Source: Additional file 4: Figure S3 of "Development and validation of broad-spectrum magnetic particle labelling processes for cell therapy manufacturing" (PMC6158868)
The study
The authors incubate therapeutically relevant cells, including human stem cell-derived cardiomyocytes, with iron-containing magnetic particles (SiMAG) and examine uptake, viability and function.

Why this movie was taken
To look at cultured cardiomyocytes, a cell type that can contract spontaneously, after particle labelling at different doses. Greyscale transmitted-light (probably bright-field) views, no fluorescent marker shown. It is a composite of 14 panels. Upper block: unlabelled controls (0x), 2.5 µg/mL (0.25x) and 5 µg/mL (0.5x). Lower block: 10 (1x, the standard dose), 50 (5x), 100 (10x) and 1000 µg/mL (100x). Outer labels give 0.5 µm particles in the upper row of each block and 1.0 µm in the lower row; in the upper block, inner labels give the reverse order, so particle size there is uncertain. Labelling was probably for 24 h. Frame interval, playback speed and scale are not given; panels may be separate looped clips.

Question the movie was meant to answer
What do the cells look like and how, if at all, do they move at each particle dose and size?

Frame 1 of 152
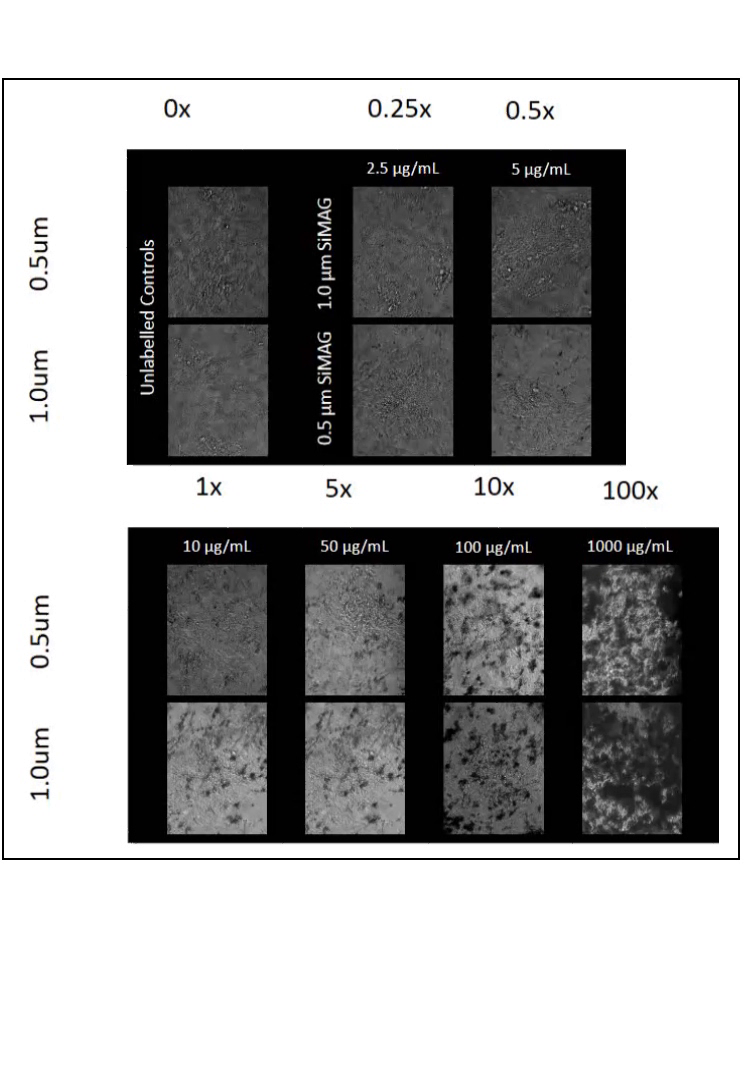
Human stem cell-derived cardiomyocytes form these sheets, and the experiment asks whether a load of iron-containing particles stops them from beating. In other cultures such cells depolarise spontaneously. Calcium enters through L-type channels and triggers further release from the sarcoplasmic reticulum, the sarcomeres shorten, and gap junctions pass the excitation on so that neighbours beat together. SiMAG particles settle onto the cells and are probably endocytosed; in principle they could burden lysosomes, release iron, stiffen the layer or disturb the membrane.

In the controls and at 2.5 and 5 µg/mL, the cells cover the dish as a nearly continuous, textured layer with denser, ridged patches that are probably multilayered. Dark clumps, most likely aggregated light-blocking particles, become plentiful by 100 µg/mL, between which cell texture is still visible. At 1000 µg/mL, particles mask most of the layer, so its patchy look cannot be read as cell death. Transmitted light also cannot separate internalised particles from those lying on top. The 1.0 µm panels at 10 and 50 µg/mL look identical, perhaps one clip used twice, so they may not be independent doses. A single frame cannot show beating; the cells' contractile state remains open.

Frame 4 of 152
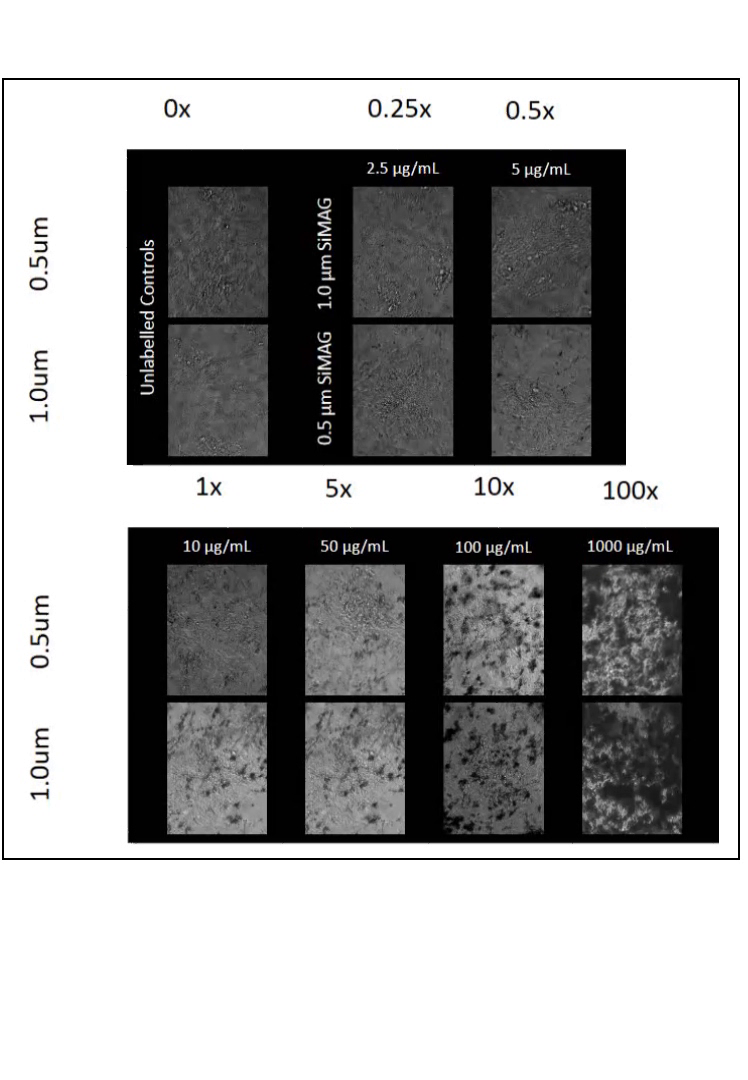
Cardiomyocytes in two of the dishes appear to start shortening by the end of this interval. In the 5 µg/mL sheet crossed by a slanting band of ridges, and among the particle clumps at 1000 µg/mL (0.5 µm), cells and clumps shift by somewhat under a hundredth of the panel width after holding still for three frames. Shortening of this kind is driven, in other cultures, by calcium released from the sarcoplasmic reticulum, which frees actin for myosin. With no recoil seen yet, this is the start of a probable beat rather than a proven one.

All other sheets, including the controls, are still at rest. Stem cell-derived cardiomyocytes elsewhere spend much of each cycle relaxed, while calcium is pumped back and the membrane drifts toward threshold, so rest here does not mean quiescence. Clumps that move with the layer must be coupled to it, so they can serve as markers of beating where cell texture is hidden. Shading along one edge of the 50 and 1000 µg/mL panels (0.5 µm) clears at the same moment and is an illumination change.

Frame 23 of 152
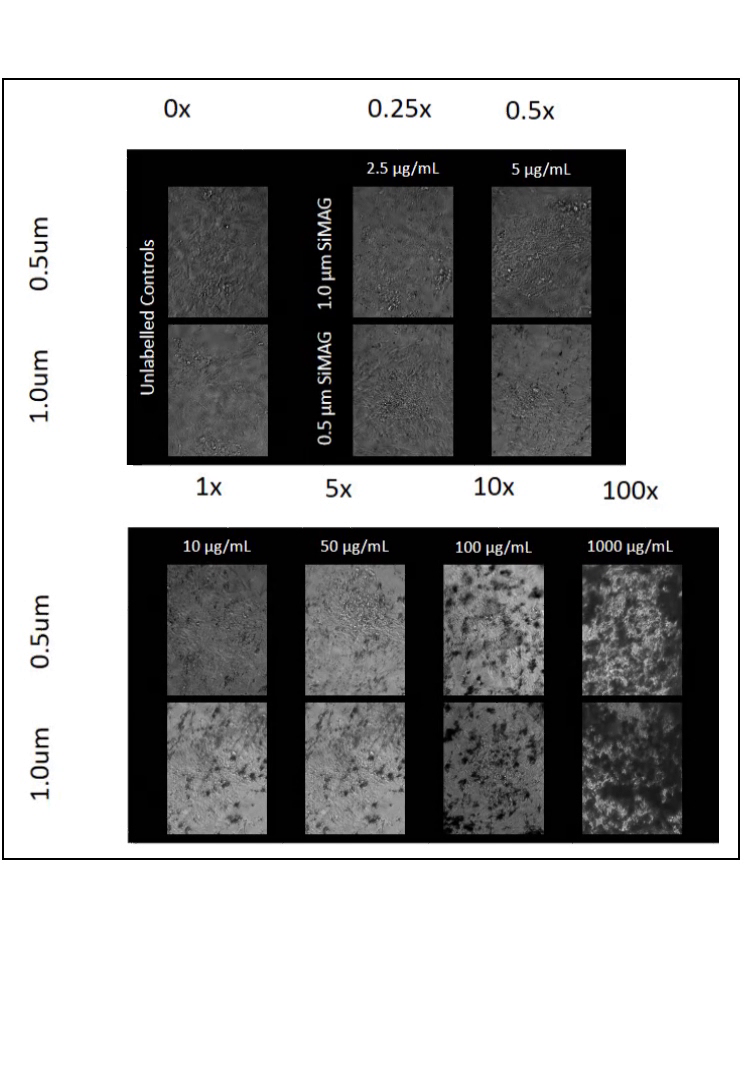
Every cardiomyocyte sheet beats once in this interval, from the unlabelled controls to 1000 µg/mL. The most mobile fifth of each field is drawn in by about 0.7 to 1.9% of the panel width and then returns to its starting position. The movement is least in the 1.0 µm sheet at 1000 µg/mL and in one control, and greatest at 100 µg/mL (0.5 µm). Around the single central focus at 2.5 µg/mL, and the ridges at 5, 50 and 100 µg/mL, neighbouring texture moves inward, as expected if those patches contract more strongly than their surroundings. Clumps at 100 µg/mL travel with the cells and spring back, so they are mechanically attached to the layer, though this does not show uptake.

The beats come at different moments in different dishes: first in one 5 µg/mL sheet and at 1000 µg/mL (0.5 µm), last in the 2.5 µg/mL sheet with two dense foci, which is still about half shortened at the end. Separate dishes share no pacemaker, and where each clip was cut is unknown, so this order carries no dose effect. The 1.0 µm sheets at 10 and 50 µg/mL move in the same pattern, about four frames apart, so they are probably one clip started at different points.

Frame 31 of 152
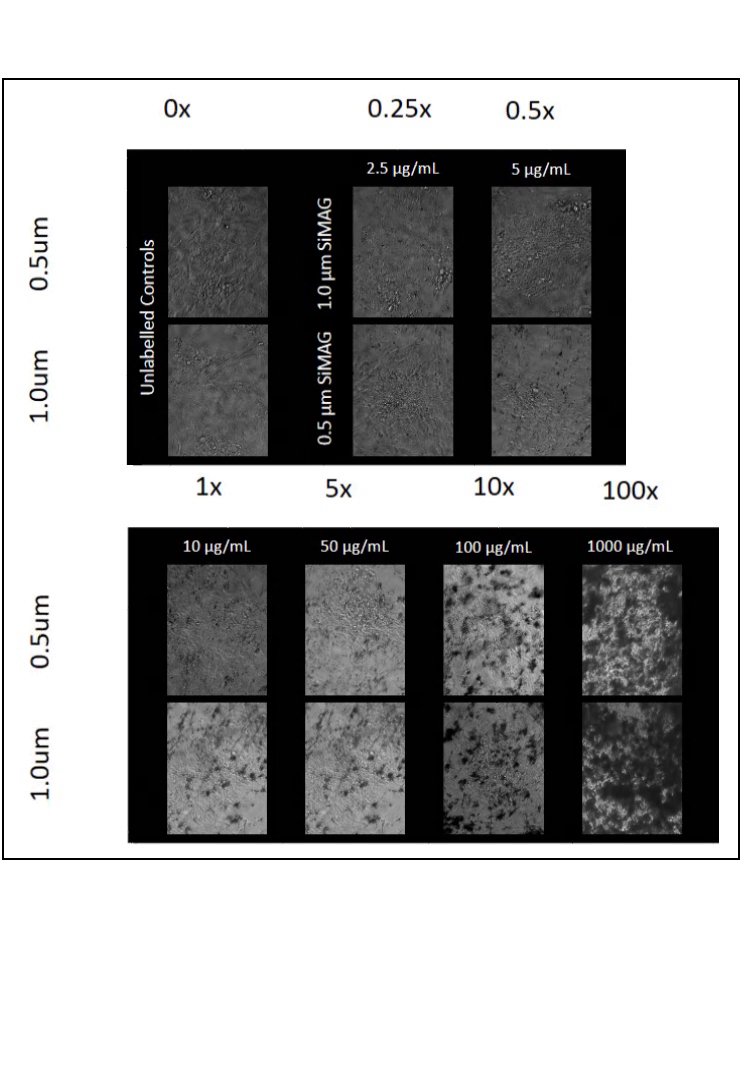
The cardiomyocyte sheets finish their beat and rest. The 2.5 µg/mL sheet with two dense foci, the last to contract, recoils over the first few frames; all the others are already back at their starting positions and stay there.

Relaxation means that calcium has been pumped back into the sarcoplasmic reticulum or extruded, so troponin again blocks most actin-myosin cross-bridges and elastic elements and neighbouring cells restore the original length. Full return at every dose argues against contracture, in which raised calcium would hold the layer shortened.

In single human stem cell-derived cardiomyocytes, the relaxed phase lasted from about 0.4 to nearly 4 s at rates of 12 to 66 beats per minute (PMC3984432). A pause is therefore normal, and this one cannot be turned into a rate because the frame interval is unknown.

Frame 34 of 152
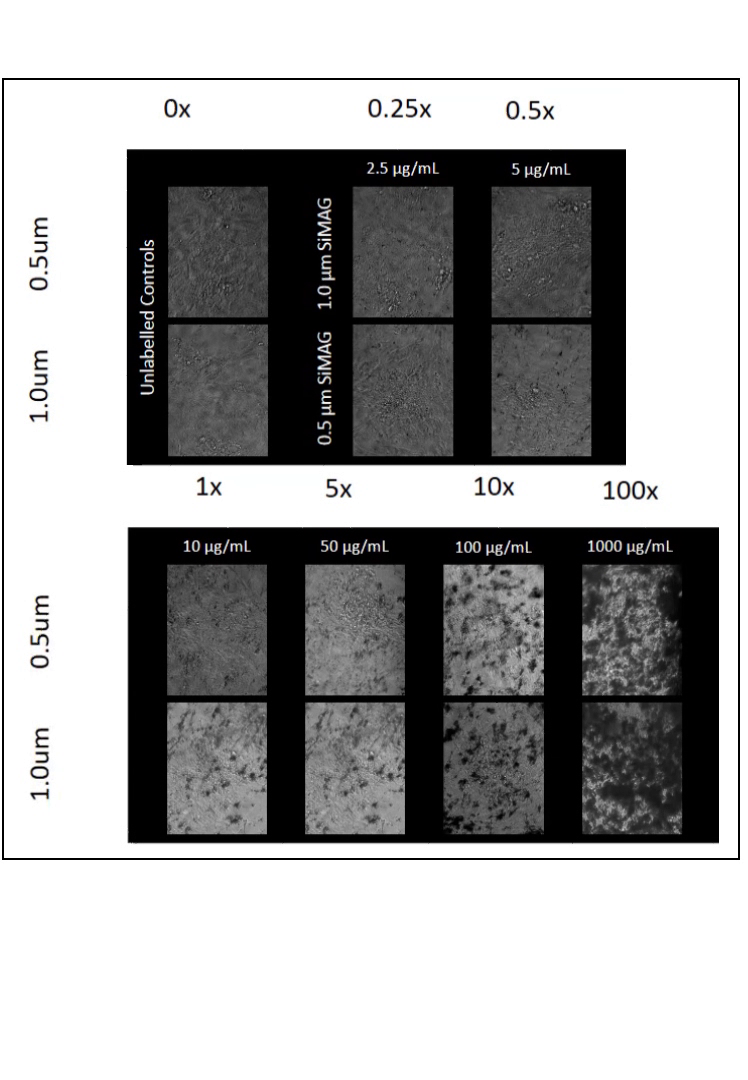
The cardiomyocyte sheets remain essentially at rest at every dose over these few frames. Clumps at 100 and 1000 µg/mL neither draw together nor recoil, and the foci in the controls and low-dose sheets keep their places, so the relaxed phase simply continues.

The 0.5 µm panels at 50 and 1000 µg/mL darken along one edge without any displacement of the cells beside it. A contraction would move texture, as the earlier beats did, so this is an illumination change and not cell retraction. The same shading was present in the opening frames, just before the first beats, which raises the possibility that the clips have begun to replay.

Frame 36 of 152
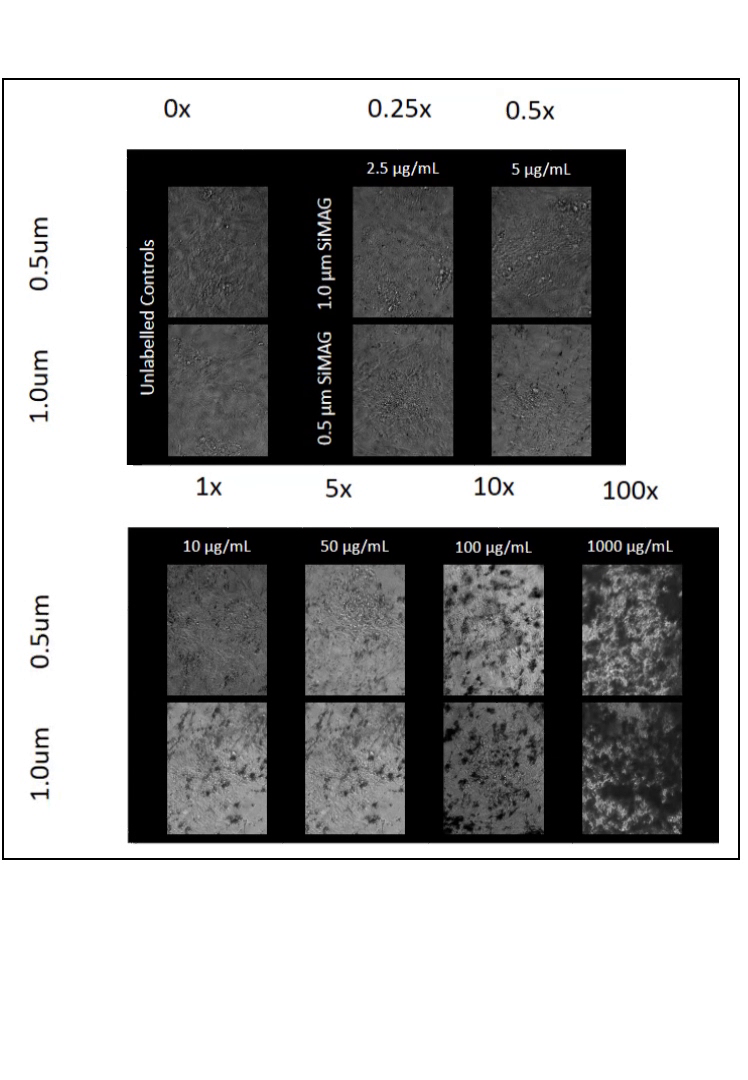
Cardiomyocytes in two dishes begin to shorten again: the 5 µg/mL sheet with the slanting ridges and the 0.5 µm sheet at 1000 µg/mL. Both pass half of their earlier excursion in the last frame, so the steep part of contraction takes no more than a frame or two. In other cultures, this upstroke reflects near-simultaneous calcium release across coupled cells. The clumps at 1000 µg/mL shift with the layer, so even beneath this particle load cells can still pull.

The controls and remaining doses are still relaxed. Edge shading clears in the 50 and 1000 µg/mL panels (0.5 µm) at the same moment, just as it did when these two sheets first shortened. Two unconnected dishes starting together twice, in step with a lighting change, suggests replayed clips more than synchronous pacemaking. The 50 µg/mL sheet loses its shading but has not yet moved, so its altered look here is no contraction.

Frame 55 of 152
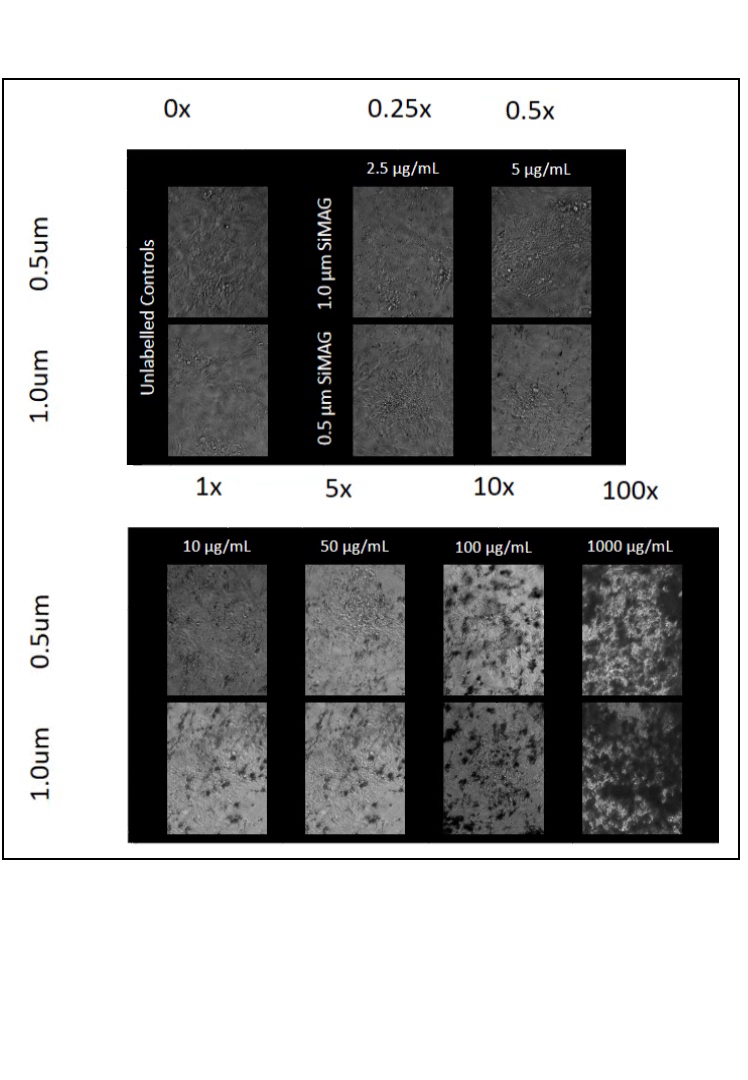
Every cardiomyocyte sheet shortens and recoils a second time. Half-maximal shortening lasts about 5 to 10 frames, and by the end all are relaxed except the 2.5 µg/mL sheet with two dense foci, which is about halfway back. At 100 µg/mL (0.5 µm) clumps move by almost two hundredths of the panel width and then return, and control cells make similar out-and-back movements over about half the field in one panel and a quarter in the other. The particle-laden layers can therefore contract, as the unlabelled ones do.

Each dish beats about 31 frames after its previous beat, keeps its place in the order and follows nearly the same path. Independent cultures would drift apart, so these are probably short clips looped together and this is the same beat shown again. It confirms that the movement is real and reversible, but says nothing about rate or regularity. In single stem cell-derived cardiomyocytes, contraction plus relaxation took roughly 0.4 to 1 s (PMC3984432); the beats here would be of that order or somewhat shorter if playback is near video rate, which is a guess.

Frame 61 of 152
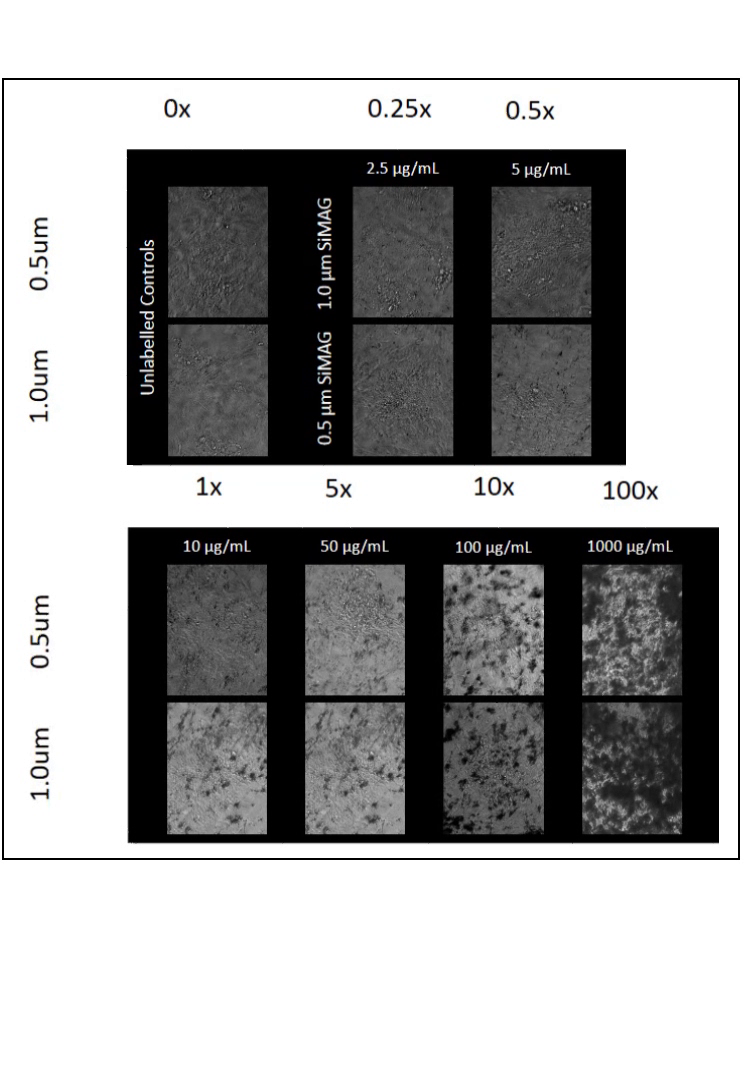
The cardiomyocyte sheets are relaxing or relaxed. The 2.5 µg/mL sheet with two dense foci completes its recoil, and every other sheet, including the controls, stays at its resting position; clumps at 100 µg/mL are back where they were before the beat.

Fine texture sharpens slightly at 10 and 50 µg/mL, but the same happens in the controls and at every dose while nothing moves. It is therefore a video effect, and should not be read as contraction or as particles entering cells. Return to an unchanged rest position shows that the layer remains anchored and elastic after shortening.

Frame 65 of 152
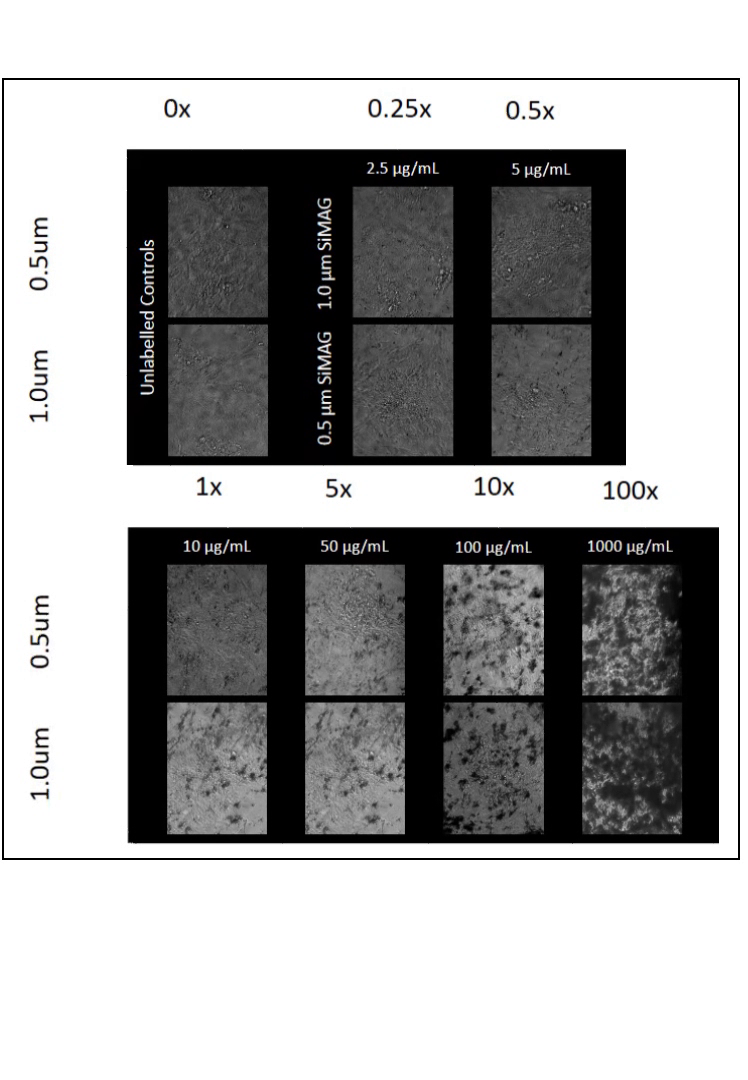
The cardiomyocyte sheets rest between beats at every dose. Clumps at 100 and 1000 µg/mL keep their spacing, and the foci do not draw in their surroundings, so the cells have not yet started another contraction that can be measured.

Shading returns along one edge in the 0.5 µm panels at 50 and 1000 µg/mL only. It moves nothing beside it and comes at the same point before the beats as on the two earlier occasions, so it probably marks the start of each replayed clip. It should not be used to count beats.

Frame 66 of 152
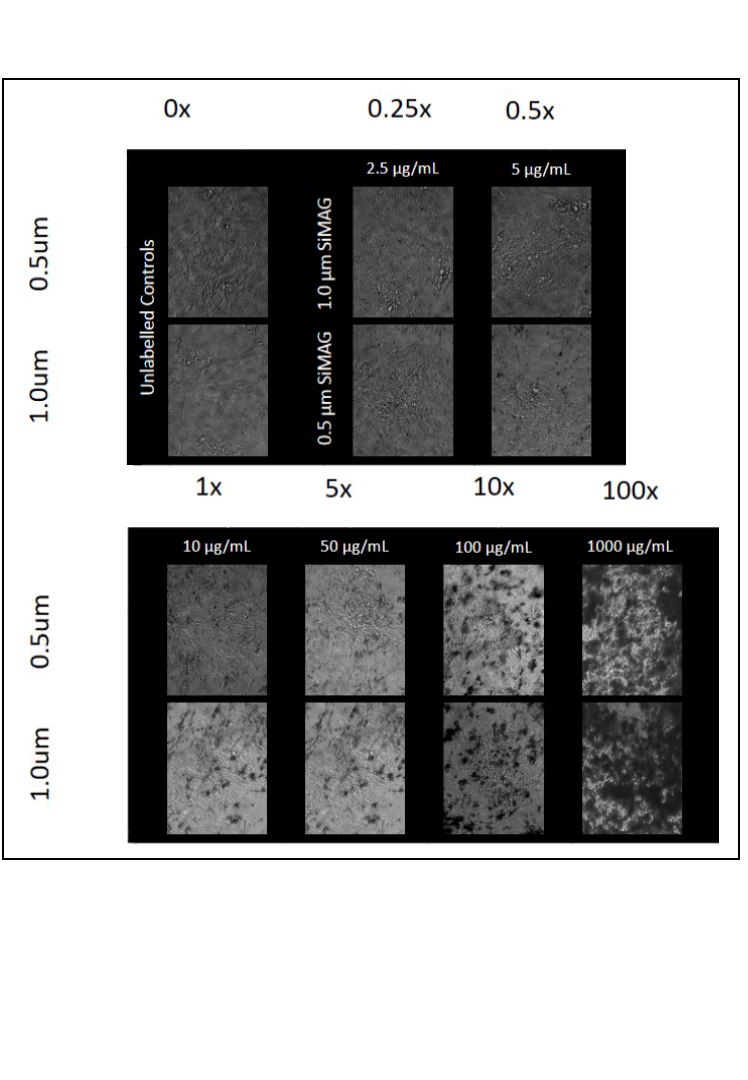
Cardiomyocytes in the 5 µg/mL sheet with slanting ridges, and in the 0.5 µm sheet at 1000 µg/mL, start to shorten within this single frame. Each covers roughly half of its usual excursion, as the steep part of a twitch would when calcium rises quickly throughout a coupled layer.

The 50 µg/mL sheet (0.5 µm) only loses its edge shading; its ridges have not moved yet, so its change in appearance is not a beat. The controls and other doses remain relaxed. The two dishes start together, at the same moment as the shading clears, for the third time. That exact repetition points to looped clips and not to a rhythm shared between cultures.

